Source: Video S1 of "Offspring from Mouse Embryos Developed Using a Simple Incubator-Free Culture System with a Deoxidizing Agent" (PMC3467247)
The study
The authors culture mouse zygotes in a sealed plastic bag kept at 37°C instead of a CO2 incubator, lowering O2 to about 5% with a deoxidizing agent, and compare the embryos with those from standard culture.

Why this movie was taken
The bag is transparent, so the authors tried it for live imaging without an incubation chamber on the microscope. Pronuclear-stage B6D2F1 (hybrid strain) zygotes, in 5 µl drops of KSOM medium on a glass-bottomed dish, were sealed in the bag after deoxidizing treatment and set on a microscope stage with a warming plate. CO2 and humidity were not controlled. Single panel, transmitted light, greyscale, no fluorescent marker; several embryos in view. Images were taken every 15 min. The printed clock runs from 01:30 to 002:20:30, most likely hours:minutes, then days:hours:minutes (about 1.5 to 68.5 h); its zero point is not stated. No scale bar. Whether the zygotes came from IVF or mating is not stated.

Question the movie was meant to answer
What happens to mouse zygotes over several days in this bag, and which structures and events can be seen through its wall?

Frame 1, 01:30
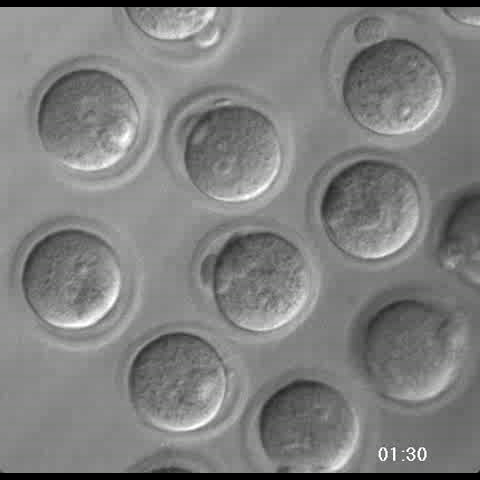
Each embryo is a fertilised egg still at the one-cell stage, probably in interphase: every cell in clear view is a single round sphere with no cleavage furrow. Around each lies the zona pellucida, a glycoprotein coat that normally holds the blastomeres together until hatching. The perivitelline space inside it holds small bodies beside several eggs, most likely polar bodies discarded at meiosis.

The background places these zygotes at the pronuclear stage, when maternal and paternal genomes occupy separate pronuclei and replicate their DNA before the first mitosis. In the upper-central zygote, and more faintly in the upper-left, upper-right and lowest ones, small ring-like structures within the granular cytoplasm are probably nucleolus precursor bodies inside pronuclei; elsewhere the pronuclei are not clear, perhaps because they lie outside the focal plane.

Mouse zygotes run mainly on maternally stored RNA and protein, with major activation of their own genome at the two-cell stage. Cleavage, compaction and blastocyst formation normally follow over about three to four days. The experiment asks whether embryos can sustain this programme in a warmed, low-oxygen bag. Low oxygen should limit oxidative damage, but KSOM's bicarbonate buffer depends on CO2 to hold pH, and CO2 is not controlled here. So far the cells look smooth and intact, without obvious fragmentation, although their ability to develop is untested.

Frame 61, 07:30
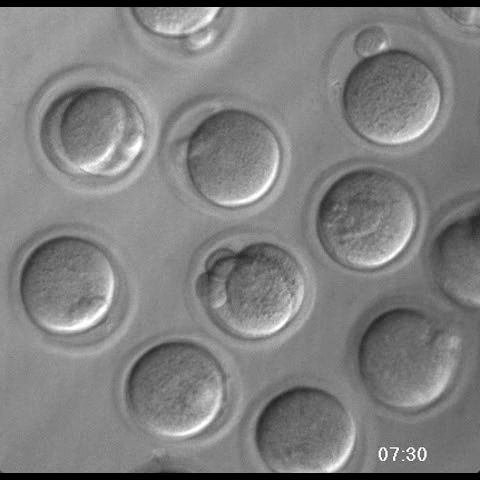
The zygotes are leaving their first interphase, and two appear to have completed the first cleavage. Ring-like nucleolus precursor bodies became clear in several eggs, supporting the earlier reading of pronuclei. They then vanished one zygote at a time: by 05:45 in the upper-left, by 06:00 in the upper-central and upper-right, by 06:30 in the lower-left and by 07:00 in the lowest. This probably marks pronuclear envelope breakdown, when Cdk1 activation condenses the chromosomes, disassembles nucleoli and lets a spindle form, although loss of focus could hide some pronuclei.

The upper-left egg changes between 07:00 and 07:30 from one sphere into overlapping rounded outlines, most likely two blastomeres viewed partly through each other, about an hour and a half after its nucleoli vanished. In other work the first mouse mitosis lasts 90-120 minutes (PMC5575289), so its neighbours, still single spheres, may simply be in mitosis.

The central egg changes between 07:15 and 07:30 into a smaller rounded cell overlying a second outline, so it probably divides along our line of sight. The bodies already lying against it now appear as several unequal ones; some are probably polar bodies, others perhaps cytoplasm shed as fragments. One fragmented embryo cannot implicate the bag.

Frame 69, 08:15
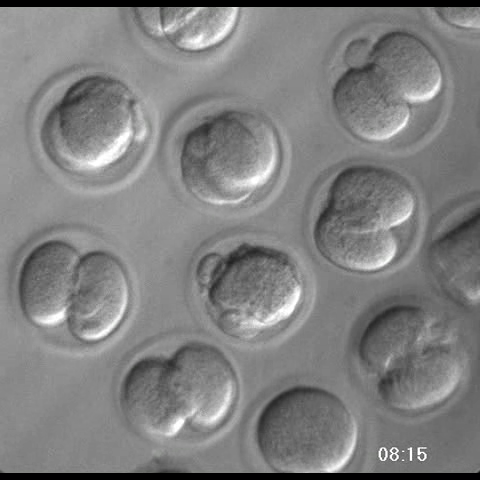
Most zygotes now complete their first mitosis and split into two similar blastomeres, in a wave lasting about an hour. The upper-right and upper-central eggs and the neighbour of the lowest, at lower left, are single spheres at 07:30 and have cleaved by 07:45. The lower-left egg nearer mid-height furrows at 08:00, and it, the mid-right and the lower-right embryos are two-celled by 08:15. An actomyosin ring probably constricts each egg across its spindle midzone, and deep furrows appear within one 15-minute interval. The upper-central egg divides about an hour and three-quarters after its nucleoli vanished and the lower-left one about an hour and a half after, which fits the 90-120 minute first mitosis known in mouse (PMC5575289) and supports pronuclear breakdown. In the upper-right embryo, the polar body sits at one end of the cleavage plane.

Afterwards, the blastomeres of the lowest embryo's neighbour press together more broadly, probably as cortical tension relaxes and adhesion grows. The lowest zygote remains undivided, but lost its nucleoli only by 07:00, so it is probably still in mitosis.

The central embryo becomes rough and irregular while its small bodies shift. This is probably cortical contraction after its division, though further fragmentation could look the same.

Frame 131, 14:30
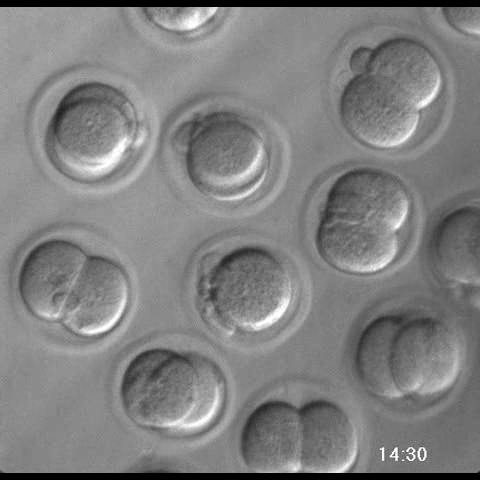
The first cleavage wave ends as the lowest zygote furrows at 08:30 and splits evenly by 08:45, so it was late rather than arrested. No two-cell embryo then visibly divides again through 14:30. That pause is expected: the mouse second cycle usually lasts about 20 hours, with a short G1 and a long G2. From other work, major genome activation and clearance of maternal mRNA occur during this stage, but unlabelled cells cannot show either.

The sister blastomeres remain distinct and intact. The lower-left pair, whose contact was uneven just after division, meets along a straighter, broader interface from about 10:00, which again fits relaxing tension and growing adhesion. This is not compaction, which normally begins at the eight-cell stage. Several pairs turn inside the zona until one cell overlies the other.

The central embryo's visible cell becomes round and smooth between about 09:00 and 10:00, so its roughness was transient. That cell is about 0.87 of the zygote's diameter, close to the 0.83-0.85 of neighbouring blastomeres, so it is probably one of two, with its sister hidden beneath. Its fragments collect on one side and look collapsed by 14:30.

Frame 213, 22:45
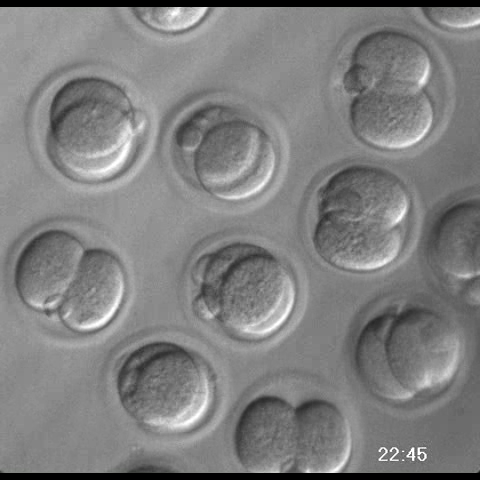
The embryos remain in their long second cell cycle: no blastomere visibly divides, and the pairs stay intact about 15 hours after the first cleavage wave. That is within the roughly 20-hour two-cell stage known in mouse, when embryos normally shift to their own transcripts, so it is not yet evidence of a two-cell block. Such a block is less likely in hybrid embryos in KSOM, but only the next division will show whether these cells can progress.

The central embryo reveals its second blastomere: a large, rounded cell gradually emerges from behind the first between 17:00 and 22:45. This takes hours, unlike the abrupt cleavages seen earlier, so its blastomeres probably divided during the first wave and have now turned inside the zona. Fragments beside them become rounder, perhaps by swelling, so this is probably a fragmented two-cell embryo.

In the upper-right embryo, the pair rotates and the polar body settles beside the cleft, showing how loosely the zona holds them.

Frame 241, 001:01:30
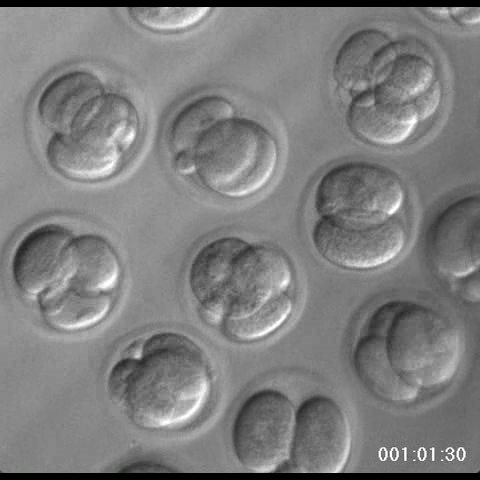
The embryos leave the two-cell stage and begin their second cleavage, so those that divide have escaped a two-cell block. The central and upper-left embryos are among the first, showing additional blastomeres by 00:45-01:00 on day one; the upper-right follows by 01:15, and the lower-left, lower-right and the neighbour of the lowest by 01:30. That is about 17-18 hours after the first cleavage wave, close to the known second cycle. Passing this point normally requires embryonic transcription, so their genomes have probably activated, though the movie cannot show it directly.

The order partly carries over: the upper-left embryo, first to cleave, is again early, while the lowest, which cleaved last, still has two cells. The mid-right and upper-central pairs are also not clearly divided, although the upper-central one shows a dim extra contour beside its polar body. Only three large cells are clear in the lower-left embryo, perhaps because sisters divide asynchronously or a fourth lies hidden. The new cells are smaller because cleavage partitions existing cytoplasm without growth.

The central embryo's division supports its reading as a fragmented two-cell embryo, and shows that fragmentation did not stop its cell cycle.

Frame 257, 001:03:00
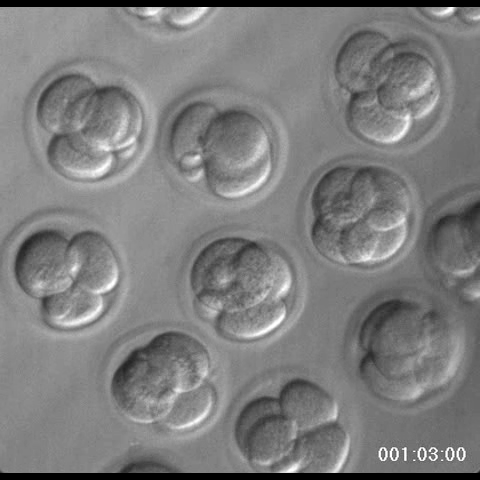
The second cleavage wave reaches its later members, so most pairs still undivided at 01:30 were late rather than blocked. Between 01:45 and 02:15 both sisters of the lowest embryo divide, about 17 hours after its own first cleavage. Its cycle length thus matches its neighbours', and it has simply carried its lag forward. One daughter pair lies side by side while the other overlaps along our line of sight, suggesting the sisters divided along different axes, a common route to the compact tetrahedral four-cell arrangement.

The mid-right pair also divides, one sister by 02:00 and the other by 02:15, but leaves more than four outlines of unequal size; overlap could explain some, fragmentation others. In the embryo between the lower-left and lowest ones, whose first sister split by 01:30, a smooth cell emerges beside a granular mass from 02:15, probably as the second sister divides.

The upper-central embryo still shows two large overlapping cells and a dim contour behind them, so it lags or one sister has divided out of focus. The lower-left embryo's third cell now shows an inner contour, supporting a hidden fourth blastomere. Elsewhere, early dividers become rounder and cleaner in outline, probably settling into interphase.

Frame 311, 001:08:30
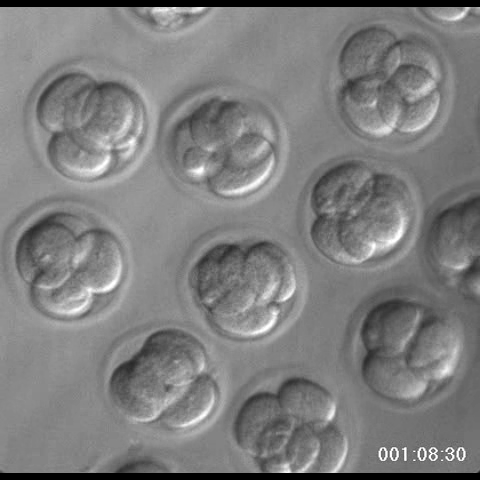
Most embryos now rest in the four-cell interphase, while the upper-central one completes the second wave late. It still shows two large, overlapping cells at 04:30 and several smaller ones by 04:45, about 21 hours after its first cleavage, against about 17-18 for its neighbours; a dim contour behind those cells leaves open that one sister divided earlier, out of focus. Lag is therefore not simply inherited: this early first cleaver spent longer at the two-cell stage, perhaps through slower genome activation or a longer G2.

The central embryo's large, granular mass becomes several clefted lobes between 07:15 and 07:45. That is probably a delayed second division of one blastomere, though rotation or further fragmentation could look similar; a third cleavage would be unusually early.

Elsewhere blastomeres mainly slide and turn inside the zona. The lower-left embryo reveals another overlapping contour, consistent with four cells, while the mid-right embryo's extra outlines resolve into fewer, larger lobes, favouring overlap over fragmentation. Cell borders stay rounded, so compaction has not begun.

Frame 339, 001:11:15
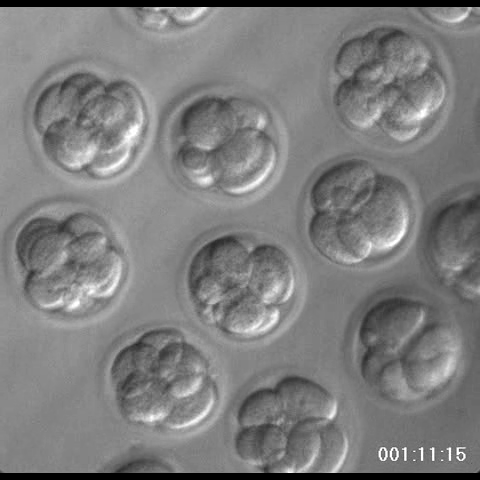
The third cleavage wave begins, carrying the leading embryos from four cells towards eight. The upper-left embryo, early in both previous rounds, starts first: extra small blastomeres appear at one side by 09:30 and on the others by 11:15, so its sisters divide in steps. The lower-left embryo divides mainly from 10:45, and the upper-right one and the neighbour of the lowest follow by 11:15. That neighbour's granular mass resolves into several rounded cells, so it probably held overlapping blastomeres.

This comes about 9-10 hours after their second cleavage, against roughly 17 for the two-cell stage. From other work, the third cycle is shorter mainly because it lacks the long G2.

In the lower-right embryo, one cell has just split. The fragmented central embryo's smooth lower cell also splits between 09:45 and 10:30, about 9 hours after it was born, so part of this embryo keeps the normal third-cycle pace; fragments still prevent a reliable count. The upper-central embryo, last through the second cleavage, mostly rearranges, as expected from its lag. The new cells bulge separately, so compaction has not begun.

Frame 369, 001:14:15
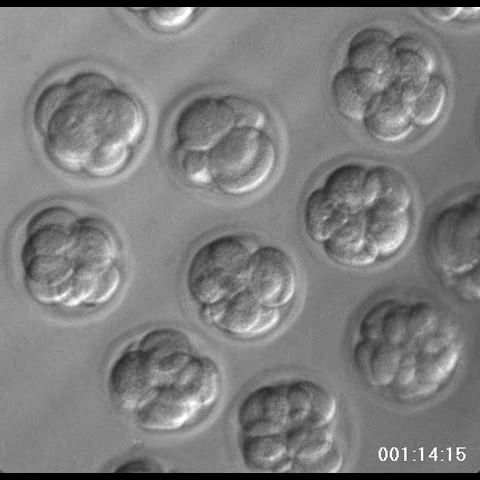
The third cleavage wave sweeps through most of the remaining embryos, carrying them to roughly eight cells. The mid-right embryo still shows large four-cell-stage blastomeres at 11:45, but furrows partition them by 12:15 and its smaller cells are clear by 12:45-13:15. The lower-right and lowest embryos divide over about the same window. All three come roughly 10 hours after their second cleavage, matching the leaders' shorter third cycle; the lowest embryo has nearly caught up. The neighbour of the lowest splits its last large cell by 12:15.

The upper-central embryo keeps its large cells, but at about 9.5 hours after its late second cleavage it is not yet clearly arrested. The fragmented central embryo divides no further here, leaving cells of unequal size, as expected if its blastomeres run on different schedules.

In the upper-left embryo, borders between the central cells fade from 13:15 and merge into a broad, smooth area. This may be the start of compaction, in which E-cadherin adhesion and cortical tension flatten cells together, but overlap or focus could mimic it, and its outer cells still bulge.

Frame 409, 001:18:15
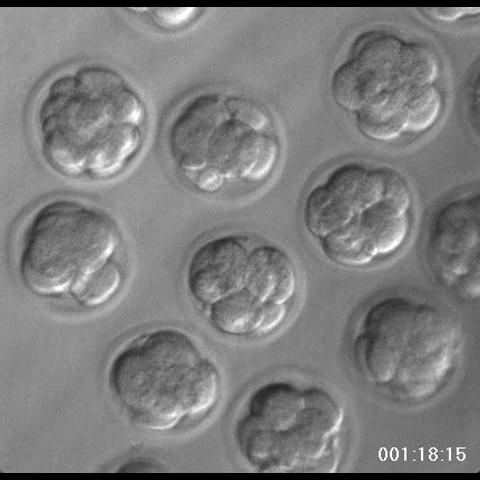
Compaction takes hold across the group, and the upper-left embryo confirms that its fading borders marked the start. Its bulging cells flatten into an almost smooth sphere by 16:15, probably as E-cadherin adhesion and contractile outer cortices draw them together. The lower-left embryo, its neighbour beside the lowest one, and the lower-right embryo smooth over by 17:00-18:15. The upper-right and lowest embryos are only partly flattened, and the mid-right one still has distinct lobes.

The upper-left embryo then loosens abruptly from 16:30: large rounded cells stand out by 16:45, and many smaller ones by 18:15. This is probably the fourth cleavage rather than failed compaction; in other mouse embryos, blastomeres round up and bulge out of the compacted eight-cell embryo as they divide (PMC2781390). The lower-left embryo's bulge at 18:15 may be starting the same process.

The upper-central embryo's large cells split at last, one by 15:45 and another by 17:15, so it was delayed, not arrested; its third cleavage comes about 11-12 hours after its second. The fragmented central embryo mostly rearranges without clear compaction.

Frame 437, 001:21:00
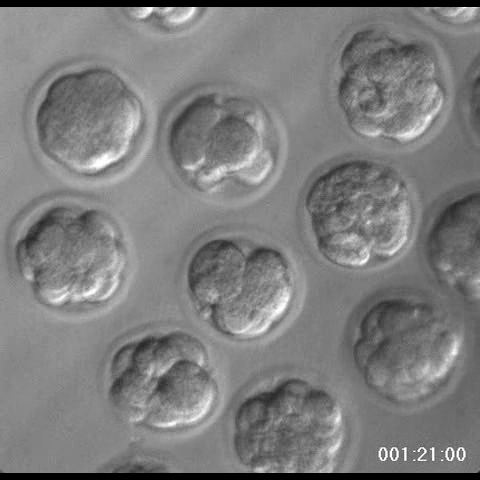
The fourth cleavage sweeps through the group, and the upper-left embryo shows that its loosening was temporary: its many small cells flatten back into a nearly smooth morula between 18:45 and 21:00. Adhesion and cortical flattening probably return as its cells leave mitosis, arguing against failed compaction.

The same cycle follows elsewhere. The compacted lower-left embryo and its neighbour beside the lowest one break into distinct cells by 19:45, as the lower-right one does. The upper-right embryo rounds up and divides between 19:00 and 20:30, and begins to flatten by 21:00. The mid-right embryo first smooths, then shows many small cells by 20:45, as does the lowest, about 8 hours after their third cleavage. From other work, this division towards 16 cells sets some cells inside as future inner cell mass and leaves polarised outer cells as future trophectoderm, which these images cannot resolve.

The fragmented central embryo shows extra small contours at 18:45-19:30, probably another round of division, then flattens into two broad lobes by 20:15. That suggests it can compact, though unevenly. The delayed upper-central embryo keeps its large cells.

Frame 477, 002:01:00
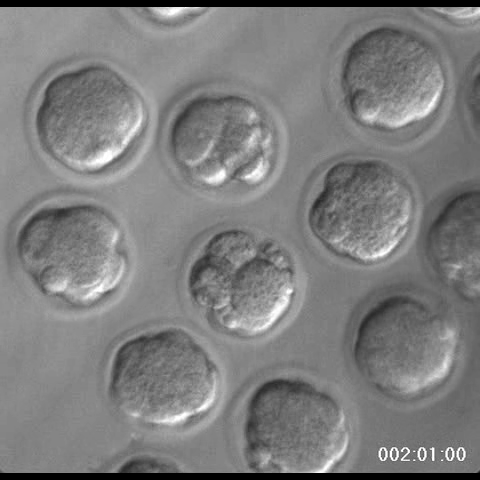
The embryos leave the fourth cleavage and recompact into morulae, extending to most of the group the cycle first seen in the upper-left embryo. The lower-right and lower-left embryos flatten by about 22:15-23:00, and the upper-right and mid-right ones by about 23:45. The lowest, still lobed at 23:00, smooths by 00:15. The neighbour of the lowest resolves its large cells into many small ones by 22:15, then flattens by 23:45. Exit from mitosis probably restores junctional adhesion and outer cortical tension. From other work, outer cells then seal tight junctions and begin pumping fluid; no cavity is visible yet.

The upper-right morula leaves one small rounded body at its margin, perhaps an unincorporated cell or the polar body.

The delayed upper-central embryo now fades some borders and flattens its outer edge, probably compacting late. The central embryo breaks its two lobes into smaller units by 23:00, then keeps one smooth mass beside separate cells and fragments: division with partial recompaction, or further fragmentation.

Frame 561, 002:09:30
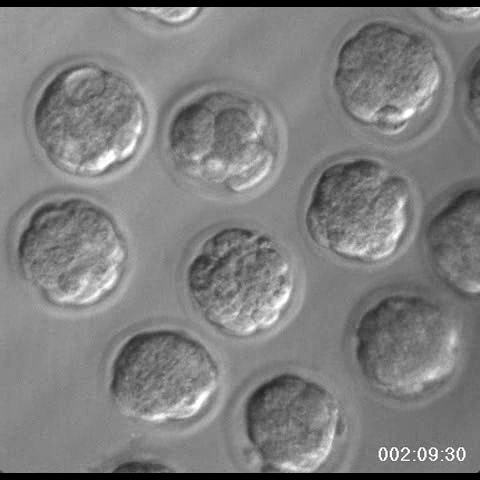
The morulae gradually enter what is probably the fifth cleavage, from about 16 cells towards 32, while staying largely compacted. The upper-left embryo's margin becomes scalloped by 02:30-03:45, the upper-right's by 05:15 and the lower-left's by 05:15-06:45, roughly 9-11 hours after the fourth cleavage in the upper-left and lower-left. Only local bulges appear, probably because fewer cells round up at once and stronger junctions hold the rest, though cells cannot be counted.

By 09:30 the leading upper-left embryo shows a smooth oval contour near its edge. This may be an early fluid pocket, formed as outer cells pump ions and draw in water, but a rounded mitotic cell could look similar.

The fragmented central embryo merges its two lobes between 06:45 and 09:30 into one nearly round, bumpy mass, so it compacts late. The upper-central embryo's large cells regain sharp borders, so the late compaction I suggested did not hold. Small bodies remain outside the upper-right and lowest morulae, probably excluded cells or polar bodies.

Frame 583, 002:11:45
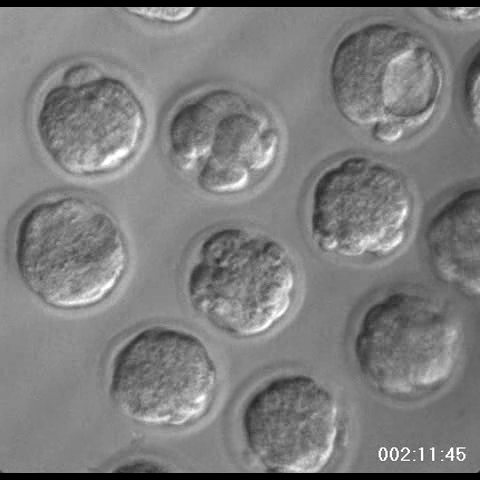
Outer cells begin pumping fluid, turning the leading morulae into early blastocysts. The upper-left embryo's oval contour expands from 09:30 to 11:15 into a pocket spanning much of its upper half, so it was a cavity rather than a rounded mitotic cell. From other work, Na+/K+-ATPase drives ions inward, water follows, and tight junctions hold the fluid.

By 11:45 that cavity has collapsed: the cell mass shrinks from the zona, leaving one small bulge, either a remnant of the cavity wall or an outer cell. Mouse blastocysts often collapse and refill, probably when a junction leaks under pressure or during division, so this need not mean damage.

The upper-right embryo follows, with a pocket emerging around 11:00 and enlarging sharply by 11:45, while its small body stays outside. The lower-left embryo smooths its scalloped margin, but a cavity is not clear. The mid-right embryo's margin breaks into small bulges, probably its fifth cleavage. The upper-central embryo only rearranges its large cells, and the fragmented central one stays bumpy without an obvious cavity.

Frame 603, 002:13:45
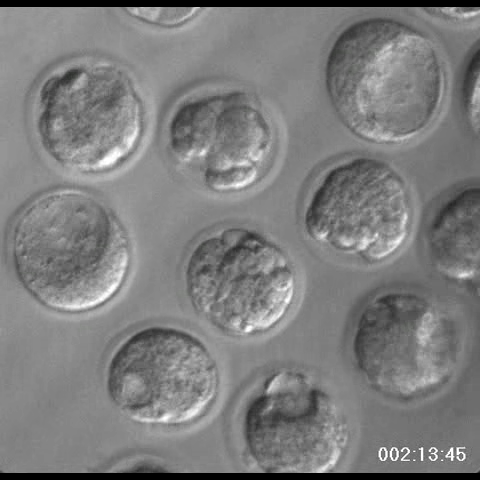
Fluid pumping has now spread through the group, so most intact embryos are becoming blastocysts. The upper-right embryo swells steadily to fill its zona, pressing its small outside body flat until it is no longer distinct. The lower-left embryo enlarges too, and a broad curved boundary sharpens within it from about 12:00: probably a large cavity. New pockets appear at one pole of the lowest embryo by 12:45 and, smaller and round, in the neighbour of the lowest by 13:30. The lower-right embryo develops a similar internal boundary, though blurred by focus.

The upper-left embryo spreads back towards its zona as its bulge merges into the margin, suggesting refilling after collapse, though its cavity is still unclear. The mid-right embryo stays lobed: a knob and a broad lower bulge still stand out at 13:45, so some of its cells are probably still dividing or have not fully readhered.

The upper-central embryo only shuffles large cells, and the central one shows deeper clefts but no clear cavity. Cavitation probably needs a sealed outer epithelium, which their poor compaction may prevent.

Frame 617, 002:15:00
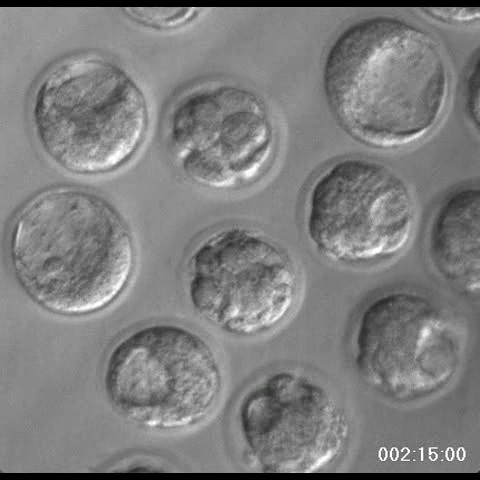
The blastocysts keep pumping fluid, and the upper-left embryo shows that its collapse was reversible. Its cavity reopens at the upper pole by 14:45 and spreads into a broad lens by 15:00, about three hours after it emptied, so its outer epithelium has probably resealed and kept transporting ions.

The mid-right embryo, which lagged, now shows a rounded pocket at its margin by 14:45, probably its first cavity, while the one in the neighbour of the lowest roughly doubles in width. The lowest embryo opens a second pocket beside its polar one by 14:45; by 15:00 the polar pocket has shrunk among bulging cells. That may be local leakage, or fluid shifting between pockets: in other mouse embryos, small lumens merge or drain into one dominant cavity.

The upper-right and lower-left blastocysts stay expanded. The upper-central embryo shows extra, smaller contours, either a very late division or rearrangement, and the fragmented central one shifts its clefts, still without a clear cavity.

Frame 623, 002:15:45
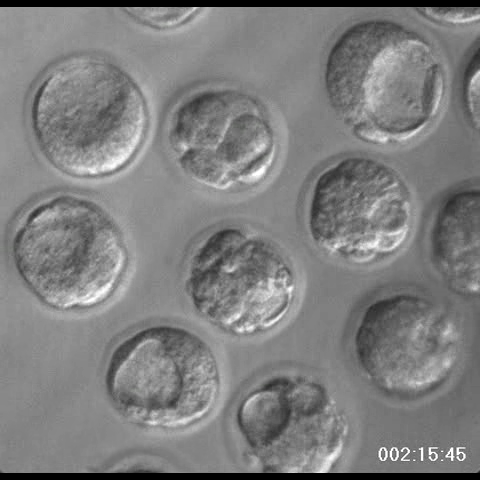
Two blastocysts suddenly lose fluid while others keep filling, so expansion here is a cycle of pumping and leakage. The upper-right embryo pulls away from its zona between 15:00 and 15:15, but keeps a smaller, sharply bounded cavity, so its collapse is only partial. A small body reappears in the space it vacates, supporting the idea that swelling had pressed the excluded body flat. The lower-left embryo stays expanded until 15:30, then shrinks and scallops by 15:45. Such fast loss, against hours of filling, fits junctions opening under pressure or during division, perhaps helped by cortical contraction.

The upper-left embryo keeps swelling towards its zona, and the cavity in the neighbour of the lowest widens steadily. In the lowest embryo, the second pocket grows into a large, rounded blister, consistent with one lumen gaining over another.

The mid-right and lower-right cavities become less distinct, through leakage, rotation or focus. The fragmented central embryo gains a pale area under a thin, curved wall at its margin by 15:30, possibly a first small cavity despite its poor compaction. The upper-central embryo again shows a few large cells, favouring rearrangement over the late division I suggested.

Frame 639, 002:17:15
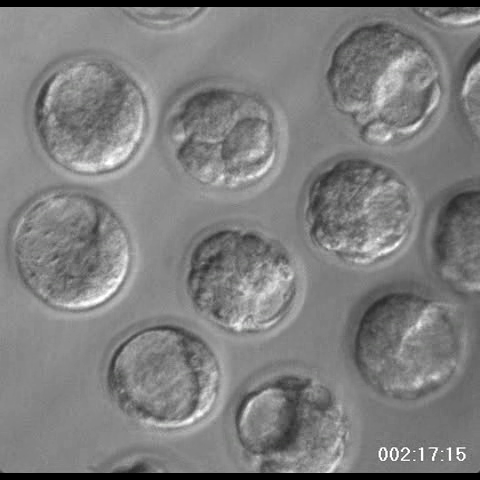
The blastocysts keep cycling between filling and leaking, each on its own schedule. The lower-left embryo loses its scalloped edge by 16:15 and then swells against its zona, so its outer epithelium resealed within about half an hour. The upper-right embryo also refills its zona by 16:15-16:30, then collapses again by 17:00, freeing its small outside body; repeated leakage with recovery points to transient junction opening rather than lasting damage. The upper-left embryo shrinks abruptly between 15:45 and 16:00, its second collapse, and only slowly rounds out again.

The neighbour of the lowest fills without interruption: its cavity widens from about half to most of its width, while the embryo itself barely enlarges. Pressure is probably stretching the outer wall thin and crowding other cells into a crescent, perhaps including the future inner cell mass, though rotation may contribute. The lowest embryo's blister distorts at 16:15, then rounds up again, and the lower-right embryo's cavity boundary sharpens.

The fragmented central embryo keeps its pale area beneath the thin wall while its clefts soften, so part of its margin has probably sealed; the upper-central one still shows large, separate cells.

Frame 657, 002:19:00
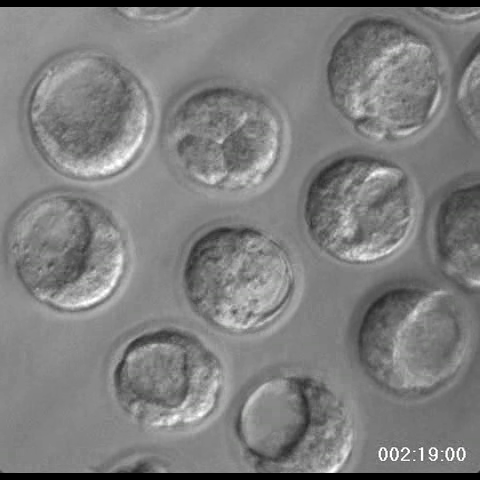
Most blastocysts now gain fluid, while the neighbour of the lowest shows that uninterrupted filling was no protection against leakage. Its cavity shrinks abruptly between 17:15 and 17:30 as the surrounding wall thickens, then becomes angular and does not refill by 19:00; relaxed outer cells probably retract around the remaining lumen. The lower-left embryo also contracts slightly by 18:15, but keeps a cavity whose boundary sharpens again.

The upper-right embryo refills, squeezing its small outside body flat once more, and the upper-left one swells against its zona. The lowest embryo's blister becomes a broad, smooth cavity that packs the other cells to one side. The lower-right cavity grows clearer, and the mid-right embryo regains a curved internal boundary as its edge smooths.

The fragmented central embryo loses most of its clefts as its pale area keeps widening behind the thin marginal wall. Late sealing followed by slow fluid accumulation would explain this, although the area stays more granular than its neighbours' cavities. The upper-central embryo's large cells press together with a smoother outer edge, so late adhesion may be resuming.

